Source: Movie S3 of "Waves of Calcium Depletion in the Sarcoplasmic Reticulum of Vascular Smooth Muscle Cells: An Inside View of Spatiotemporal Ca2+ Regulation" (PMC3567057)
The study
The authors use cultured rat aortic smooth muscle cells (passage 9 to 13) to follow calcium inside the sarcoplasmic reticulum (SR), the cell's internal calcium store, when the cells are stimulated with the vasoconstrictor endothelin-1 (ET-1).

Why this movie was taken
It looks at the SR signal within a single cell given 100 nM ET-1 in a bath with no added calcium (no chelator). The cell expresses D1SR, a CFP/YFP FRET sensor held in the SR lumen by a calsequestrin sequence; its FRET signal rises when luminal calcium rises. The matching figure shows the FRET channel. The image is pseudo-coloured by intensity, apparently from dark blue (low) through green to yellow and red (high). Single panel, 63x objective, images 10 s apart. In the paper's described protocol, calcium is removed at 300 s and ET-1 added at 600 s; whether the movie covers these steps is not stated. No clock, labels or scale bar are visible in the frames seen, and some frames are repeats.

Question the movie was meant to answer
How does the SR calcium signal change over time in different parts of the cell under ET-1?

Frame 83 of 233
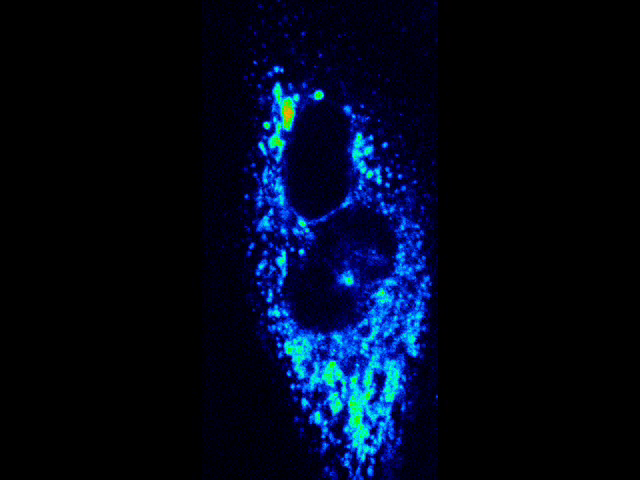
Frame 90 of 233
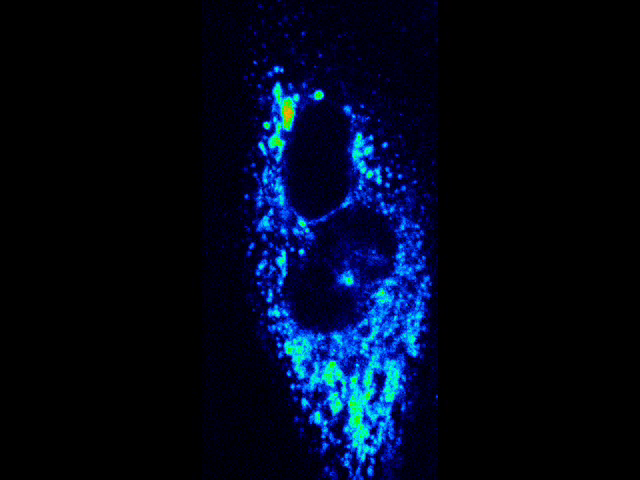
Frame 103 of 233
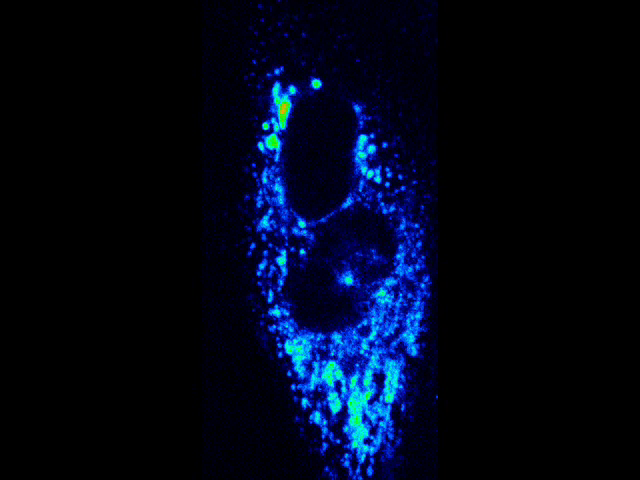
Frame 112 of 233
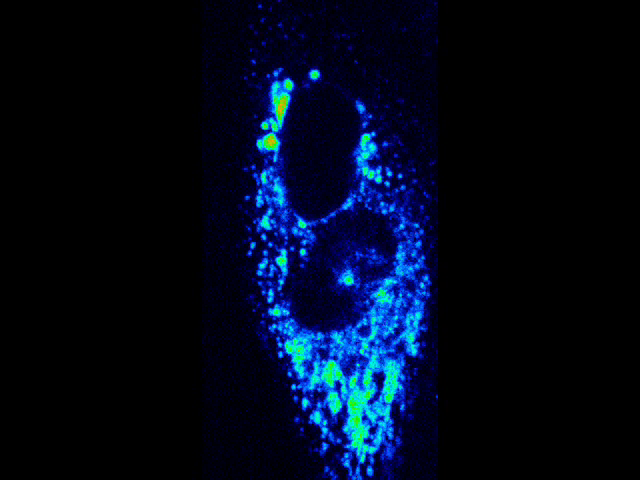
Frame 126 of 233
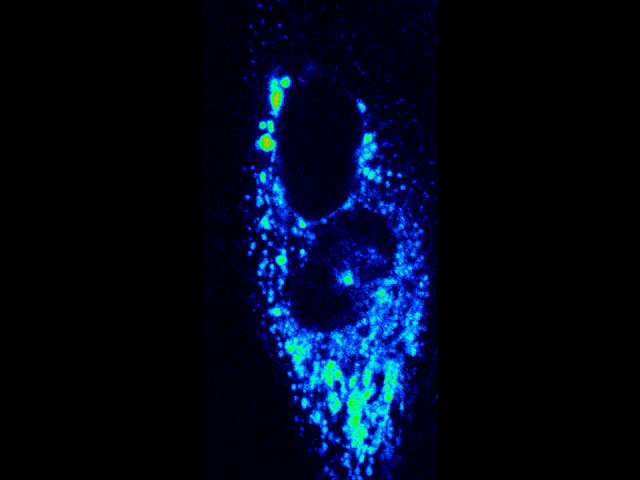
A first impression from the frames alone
SR beside the compartment beads and separates into rounded bodies that keep a strong signal. Seen: a continuous group of SR (frames 83-126) becomes a spindle, then two swellings joined by a bridge (frames 140-146). The bridge thins (frames 153-154) and clear gaps separate a row of rounded bodies by frame 168; the largest remain bright at frame 233. Inference: tension-driven pearling of a dilated tubule, or regulated ER fragmentation, may divide the store into compartments that hold calcium without visible continuity. Established: ER can form vesicles under some calcium-related stimuli in other cells. Unresolved threads may persist, and a single FRET channel mixes sensor amount with calcium.

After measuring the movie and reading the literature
Calcium store rounds into separate bright balls
In one artery muscle cell, calcium-store material beside a growing dark space is carried outward and rounds up into a few separate balls; one connecting bridge visibly thins and breaks, the two largest upper balls stay bright, and several smaller ones fade or disappear.

What cannot be settled comes first: whether the bodies are truly sealed off, and whether they hold calcium, needs bleaching, a z-stack or a per-body CFP/YFP ratio, and the movie offers none.

What is seen is one bridge break on one flank of one cell. The movie holds 32 distinct images 10 s apart, about 1190-1500 s of the experiment. At frames 109-137 the dense SR patch is a spindle with a small round body beside it; by frame 144 they form a dumbbell. The bridge falls from 74 to about 10 units in some 40-70 s, close to the dark lumen's 3, while both ends stay bright. Left-flank SR rounds up and its maxima fall in all six detector settings; the lower SR of the same cell stays flat. The body travels about 5 um with the hole's edge, far beyond drift.

The first reader's account needs correcting. A single strand did not divide into a row: the upper swelling and lower body existed before the break. Nor does every body keep its signal. The upper and middle complex loses 10%, the lower body 31% and the small doublet 89%. My first idea that bodies mainly merge is also weakened: signal falls during the apparent mergers, and one upper body seems to fade beside its partner.

The best explanation, about 50% likely, is that SR pushed against the cell edge by an expanding space is gathered and rounded into a few bodies, with smaller ones fading or leaving focus. The cause is inferred. Against it, the upper-left signal halves overall, the right flank does not bead, and the paper's ratio data show a calcium-rich rim averaged over 5 experiments. Pearling, calcium-triggered fission, the authors' depletion wave and focus change all remain open.

It does not repeat in the one testable companion movie, S2, whose rim stays granular. A still in Fig 12 shows similar bodies in what appears to be another cell, without their history.

The paper prints this cell and its bodies in Fig 11A but comments only on arrest at the nucleus; elsewhere it infers intact, continuous SR, the structural evidence being another cell. The nearest opened paper shows reversible ER fission in neurons (PMC2668765). What is left as new is only the setting: local rounding and one break beside an expanding space in smooth muscle. It is a modest lead, of interest because it questions continuity in this cell.

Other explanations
1) Tension-driven pearling of one tubule (about 13%): for, spindle to dumbbell and a bridge thinning over about 70 s; against, the upper swelling and lower body were separate beforehand, only 1 break, and bodies of 2.4 um are far larger than ordinary ER tubules (established). No tension or tubule width was measured.
2) Regulated ER fission after calcium rise (about 12%): for, known elsewhere (PMC2668765); against, confined to one flank, lower SR count flat. No cytosolic calcium in this movie.
3) Authors' depletion wave over fixed SR, leaving resistant or reloaded bright sites (about 13%): for, ratio-based rim rise and centre loss (Figs 4, 5) and ER-Tracker in Fig 6B; fading small bodies fit emptying; against, about 5 um movement with the edge, shape change, and bands that shift outward in Figs 11B and 12.
4) Focus change or retraction hiding connections (about 12%, may co-occur): for, the doublet and upper-left body soften and fade, the top dot vanishes at 112-126; against, large bodies keep edge sharpness while the bridge dims.
Aggregation of the overexpressed calsequestrin-based sensor could explain brightness under any of them.

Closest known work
PMC2668765 (opened, passages) is nearest: rapid reversible ER fission into vesicles in neurons after NMDA or ionomycin, tested by FRAP and EM, and citing ER fragmentation in eggs and non-neuronal lines. Same: ER becomes rounded, apparently separate bodies. Differs: there widespread, glutamate-driven and continuity tested; here one flank of one smooth muscle cell, beside an expanding dark space, continuity untested. Left as new: only the setting and the local, time-resolved rounding and one bridge break. 
PMC11069511 (abstract only): giant 3 to >10 um ER vesicles after hypotonic medium and membrane breakage. 
PMC4673258 (abstract only): drug-induced ER vacuolation with calcium influx. 
PMC4873205 (abstract only): calsequestrin-positive vacuolar aggregates. 
PMC3567057 (opened): source; prints the bodies without comment.

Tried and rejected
Frame repeats: 32 distinct images used. Flicker: normalised, and raw counts agree. Clipping: none. Drift: at most about 4 px against 34 px. Detector settings: left-flank fall holds in all six. Arc-length colour inversion discarded. 'One strand divides into a row' rejected: one break only. My own first reading that most of the change is merging was weakened by signal loss in the apparent mergers. Searches for SR fragmentation in smooth muscle, ER pearling and ET-1 vacuoles returned no matching report among open papers by title/abstract.

